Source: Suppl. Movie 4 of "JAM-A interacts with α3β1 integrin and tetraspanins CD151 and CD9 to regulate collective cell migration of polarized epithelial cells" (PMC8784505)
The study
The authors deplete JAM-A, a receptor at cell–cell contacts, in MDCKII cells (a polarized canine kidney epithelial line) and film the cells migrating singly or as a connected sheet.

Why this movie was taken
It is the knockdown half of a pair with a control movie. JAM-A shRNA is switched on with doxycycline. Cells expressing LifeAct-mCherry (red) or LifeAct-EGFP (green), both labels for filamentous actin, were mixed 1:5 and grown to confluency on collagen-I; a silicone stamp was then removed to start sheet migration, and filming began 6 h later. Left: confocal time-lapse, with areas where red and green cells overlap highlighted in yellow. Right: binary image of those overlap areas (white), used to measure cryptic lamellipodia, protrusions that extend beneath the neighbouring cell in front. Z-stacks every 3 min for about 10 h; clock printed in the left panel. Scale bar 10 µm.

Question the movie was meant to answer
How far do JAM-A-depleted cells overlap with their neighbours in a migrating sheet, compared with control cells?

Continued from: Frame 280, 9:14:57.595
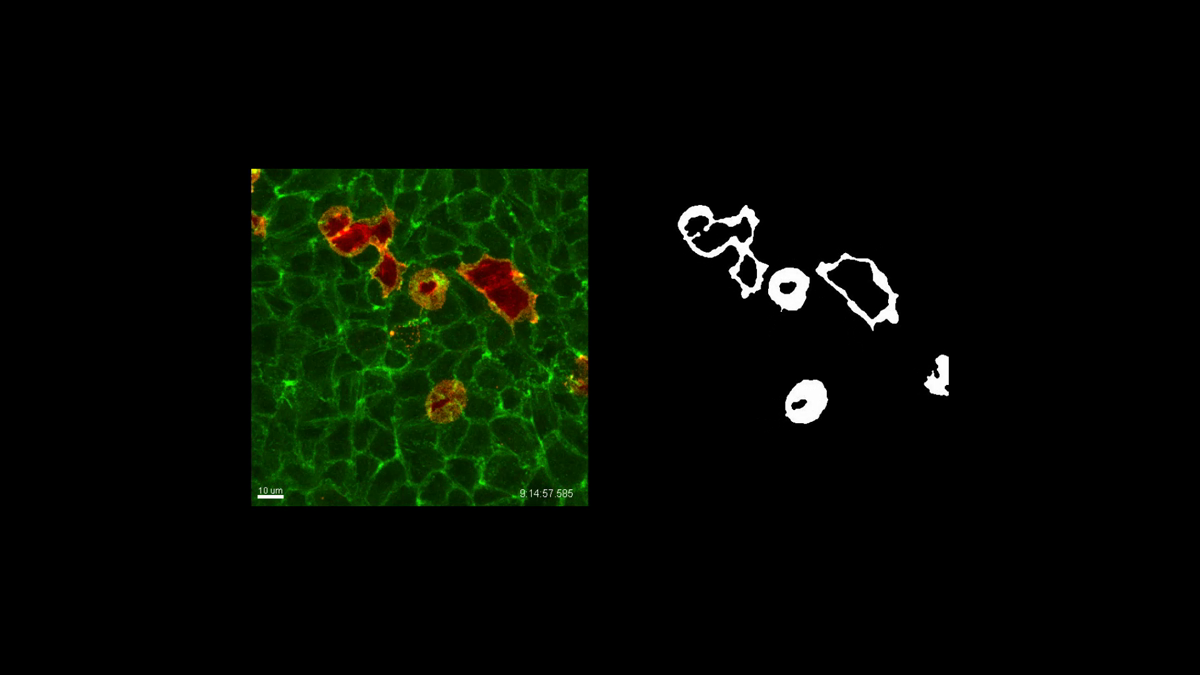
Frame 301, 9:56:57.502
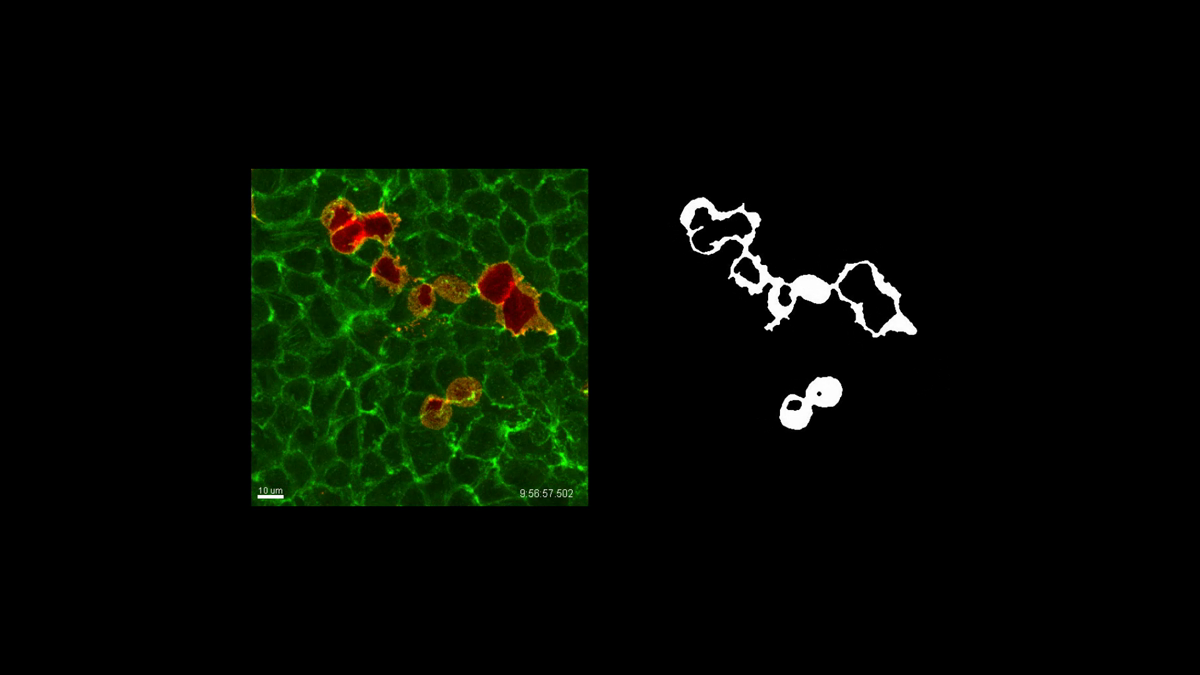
Both rounded JAM-A-depleted cells divide, confirming mitosis. The cell behind the central pair elongates by 9:21 and is two rounded bodies by 9:27; the lower rear cell remains round until 9:36 and is two joined bodies by 9:39. Bright actin at their waists is probably the cytokinetic furrow, though a neighbour's LifeAct-EGFP may contribute. Overlap masks all four daughters just after division, again probably inflated by neighbours beneath them.

Recovery is unequal: the first division's rear daughter regains core from about 9:36 while its sister stays masked, and the second pair has only small cores by 9:57. The rear daughter extends a strand toward an EGFP neighbour filled with LifeAct-mCherry specks. That neighbour has carried such specks for hours, so they are not debris of this division; they may be material it took up from mCherry cells.

The central pair withdraws its rear corner and extends a forward lobe about 7 µm into a point, its shared actin-rich border sharpening as other rims stay thin. Directional overlap and mitotic overlap thus coexist in the same mask, so comparison with the control must separate them.

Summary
The JAM-A-depleted cells migrate as a connected sheet, and each LifeAct-mCherry cell repeatedly builds and withdraws overlap with its neighbours. In other epithelial sheets, cryptic lamellipodia extend at the basal cell–matrix interface and contribute to migration [PMC10173786]; branched actin, adhesions and junctions probably share the work. Here, forward lobes fit that model. The lower rear cell's lobe grew from about 1:33, paused, then reached far ahead of its core by 2:06–2:21. Its tail thinned to a strand by 2:42 and shortened by 2:45, consistent with partial adhesion release.

Protrusion was not always forward. The rear member of the central pair made a lateral sheet about 10 µm wide by 3:09 and largely withdrew it by 4:06. The followers formed flank overlap from about 3:51, lost it by about 5:00, then overlapped on the opposite flank until 5:57. Several intrusions into cores were probably neighbours reaching beneath.

Six mCherry cells rounded and split, by about 0:36, 1:06, 6:54, 8:15, 9:27 and 9:39. Overlap covered most or all of each, then receded in the four followed long enough, though unevenly between daughters.

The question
JAM-A-depleted cells still overlap their neighbours: rims are often 2–5 µm wide, while lobes reach roughly 10–15 µm, as in the lower rear cell at 2:21. These lobes are transient, and by 9:57 the central pair has thin rims apart from a forward point. This movie and its companion control do not show an obvious excess. Among fully visible cells with a single core, and leaving out fully masked ones, overlap takes a median 56% of the cell's outline here and 60% in the control, and its farthest reach from the core is about 8 µm here and 10 µm there. The ranges overlap and the control supplies only a few cells, so a modest change either way cannot be excluded.

The mask also counts dividing cells (9:57) and probable neighbour incursions (the followers at 5:39), cannot show which cell lies underneath, and omits a strip at the rear. A fair comparison would exclude mitotic cells, normalize overlap to cell area and use many fields.

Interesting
First, overlap rises as cells round for mitosis. Neighbours may crawl under the space they vacate, keeping the sheet sealed. The association is strong across six divisions, but the cause is uncertain, since neighbours above or leaning walls would also register. Orthogonal z-views with a membrane label and Arp2/3 inhibition would test this.

Second, overlap and advance come apart. The cell behind the central pair moved about 6 µm with a thin rim before 3:39, and the followers' rear gained about 9 µm against 3 µm at the front by 6:18. Rear adhesion release may sometimes limit speed. I am moderately confident; imaging paxillin and inhibiting ROCK or calpain would test it.

Third, sister cells often lose mitotic overlap at different times, as after 6:54, when one regained core from about 7:00 and the other by about 7:39. Unequal respreading or different neighbours could explain this. Confidence is low with few divisions; many daughters should be tracked in control and depleted sheets, scoring adhesions and neighbours.

